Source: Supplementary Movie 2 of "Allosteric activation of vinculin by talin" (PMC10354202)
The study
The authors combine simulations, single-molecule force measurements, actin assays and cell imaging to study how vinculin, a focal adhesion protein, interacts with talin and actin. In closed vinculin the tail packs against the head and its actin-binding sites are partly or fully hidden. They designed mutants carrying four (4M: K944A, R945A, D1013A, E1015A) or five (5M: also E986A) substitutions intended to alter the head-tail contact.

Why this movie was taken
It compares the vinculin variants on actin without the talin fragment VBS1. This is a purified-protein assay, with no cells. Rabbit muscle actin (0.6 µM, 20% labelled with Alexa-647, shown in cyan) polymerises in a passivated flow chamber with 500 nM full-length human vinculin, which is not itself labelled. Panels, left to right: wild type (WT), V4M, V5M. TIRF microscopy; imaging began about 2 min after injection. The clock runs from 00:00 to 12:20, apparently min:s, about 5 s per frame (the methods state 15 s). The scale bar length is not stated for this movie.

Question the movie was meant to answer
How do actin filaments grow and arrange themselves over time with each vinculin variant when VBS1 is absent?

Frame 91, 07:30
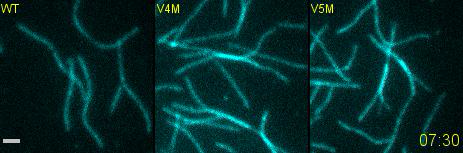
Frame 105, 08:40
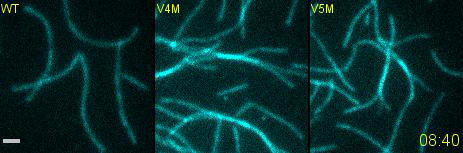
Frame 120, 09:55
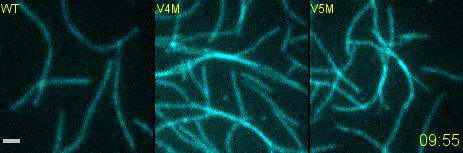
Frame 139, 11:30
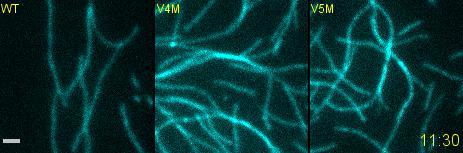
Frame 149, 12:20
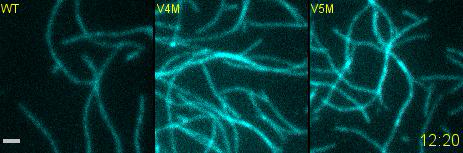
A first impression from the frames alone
The V4M core unzips to nearly the same point each time, as if a stop held the fork. Seen: from about 07:00 the strands left of the core repeatedly splay and close, a second arm merges and filaments come and go. In almost every sampled close-up the saturated core still begins at nearly the same place, and the core itself hardly moves over 12 min. If crosslinks were uniform and weak, the fork should wander. Inference: the core may differ in kind. It could be stuck to the surface, contain more filaments, hold the only pair with the favourable relative polarity, or start at the end of an extra filament. The notes say the core never opens but do not treat the fixed fork as a boundary. Caveats: this comes from sampled frames, and display saturation could exaggerate the edge.

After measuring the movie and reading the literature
Actin bundle splays beside a core that stopped moving
In one 4M-vinculin bundle the actin strands splay and close beside a stretch that has stopped moving sideways, and for about 100 seconds the fork hardly moves; sticking to the glass is the likeliest cause but was not tested.

The cause of the fixed fork could not be tested: vinculin is unlabelled, polarity is not marked, the bright core is clipped and no surface control exists. What follows concerns one bundle in one field, with two other 4M bundles for comparison.

Actin strands cross-linked by 4M vinculin repeatedly open and close at the left end of a bright core. From frame 85 to 105 the core's left edge stays within about one pixel while its right edge varies by seven. The steadiness does not last: over frames 85-149, 48 of 65 values fall in a narrow band and 17 do not, with excursions beyond 20 pixels. Earlier the edge wandered by five to eight pixels, and the strands once zipped almost to the bright dot. The claim of a stop therefore holds for part of the movie only.

The first reader's statement that the core hardly moves for 12 minutes is wrong. Early on it swings about its left end, with an angle spread of eight degrees in frames 16-30; only after frame 85 does its sideways motion drop to about a quarter of a pixel, in three of three windows. Motion then grows away from the core in both directions. The likeliest reading is that the core is held near the glass and loose strands splay where they leave it. I put this at about one half.

Several measurements count against it. The left edge coincides with the end of the immobile segment in three of three late windows, but in none of six earlier ones, and in two other 4M bundles in only six of 16 end-windows. The test is partly circular, because a traced line jitters more where strands split, and my control for this was too weak to help. The core still rocks by one to two degrees. The chamber was passivated without a tether. A stiff core held by neighbouring bundles would look the same. Early, a loose filament end marked the same boundary, with brightness rising from about 1.4 to 3.3 strands. Clipping shifts the apparent edge by 11 pixels.

Segments that stay put with fanning arms are seen in Movies 3 to 5 and not in actin alone, which has a different field and scale.

The paper reports that 4M bundles are less stable than 5M bundles; Fig. 5, Supplementary Fig. 10 and the movie legends show no fork analysis. The nearest paper opened, PMC7682986, already describes fast zippering and local immobilisation of vinculin bundles. What remains is a single ordinary case, useful mainly as a caution when judging bundle stability from such movies.

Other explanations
1. End of an extra filament marks the boundary: early, likely part of it (about 50% as a contributor). A loose end is seen at the left of the core in frames 9 and 21-34, u about -17 to -25; intensity in frames 1-15 goes from 516 at u=-20 to 1191 at u=0, about 1.4 to 3.3 strands. As sole late cause about 15%: mass steps up about 20% in frames 85-100, less than one strand, and not consistently in 101-127. 
2. Stiff core held by its neighbours, without surface contact: about 20%; not separable here. A second arm merges about frames 101-107, when the edge became less steady, which speaks weakly against. 
3. Display threshold alone: about 10%; it sharpens and shifts the edge but does not produce the lateral immobility. 
4. Favoured polarity or tighter crosslinking in the core: about 10%; not tested. Published tomography of VBS1-activated vinculin found no polarity preference; 4M was not studied there.

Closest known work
Nearest: PMC7682986 (opened), an earlier vinculin-actin TIRF paper. Same: vinculin zippers filaments (38 ± 17 µm/min) into stable, flexible, mixed-polarity bundles; surface-bound VBS1 makes vinculin immobilise bundles locally, and BSA spots give only transient contacts. Different: WT vinculin, deliberate anchoring with Arp2/3 in that part; passages read contain no fork tracking. Left as new: only that one 4M bundle without VBS1 splays beside an immobile core with a briefly fixed fork. 
PMC11532549 (opened): talin-vinculin TIRF; matched passages do not treat forks. 
PMC10216264 (opened): actin deliberately tethered through biotin on PEG; no bundle forks in the passages read. 
PMC3281059 (abstract only): bundling maintains attachment to nanofibres. 
PMC2443286 (abstract only): methylcellulose-induced F-actin bundling.

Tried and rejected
- Fixed-axis edge for the whole movie: misleading in frames 1-84, where the bundle lies off that axis; replaced by ridge tracking.
- Stage drift: rejected; the bright dot has SD 0.36/0.34 px.
- Filament count in the core from unclipped profile flanks (about 1230-1500, 3.5-4 strands): too uncertain to use.
- Fork at the boundary of the immobile segment as a general rule: rejected; 3 of 3 late windows in this bundle but 0 of 6 earlier, and 6 of 16 end-windows in two other bundles.
- Single-peak control for circularity: run, uninformative.
- Rigid-rod fit in other V4M bundles: Movie 3 lateral SD 1.70 px falling to 0.38-0.59; Movie 5 0.32-0.42 falling to 0.09-0.10. Cores become less mobile in these too, but the timing and cause are unresolved.
- Movie 1 as negative control: image correlation 0.07 at lag 1, vs 0.30 WT and 0.71 V4M in Movie 2, and no persistently occupied pixels. Its field and scale bar differ, so it does not show that vinculin causes sticking.

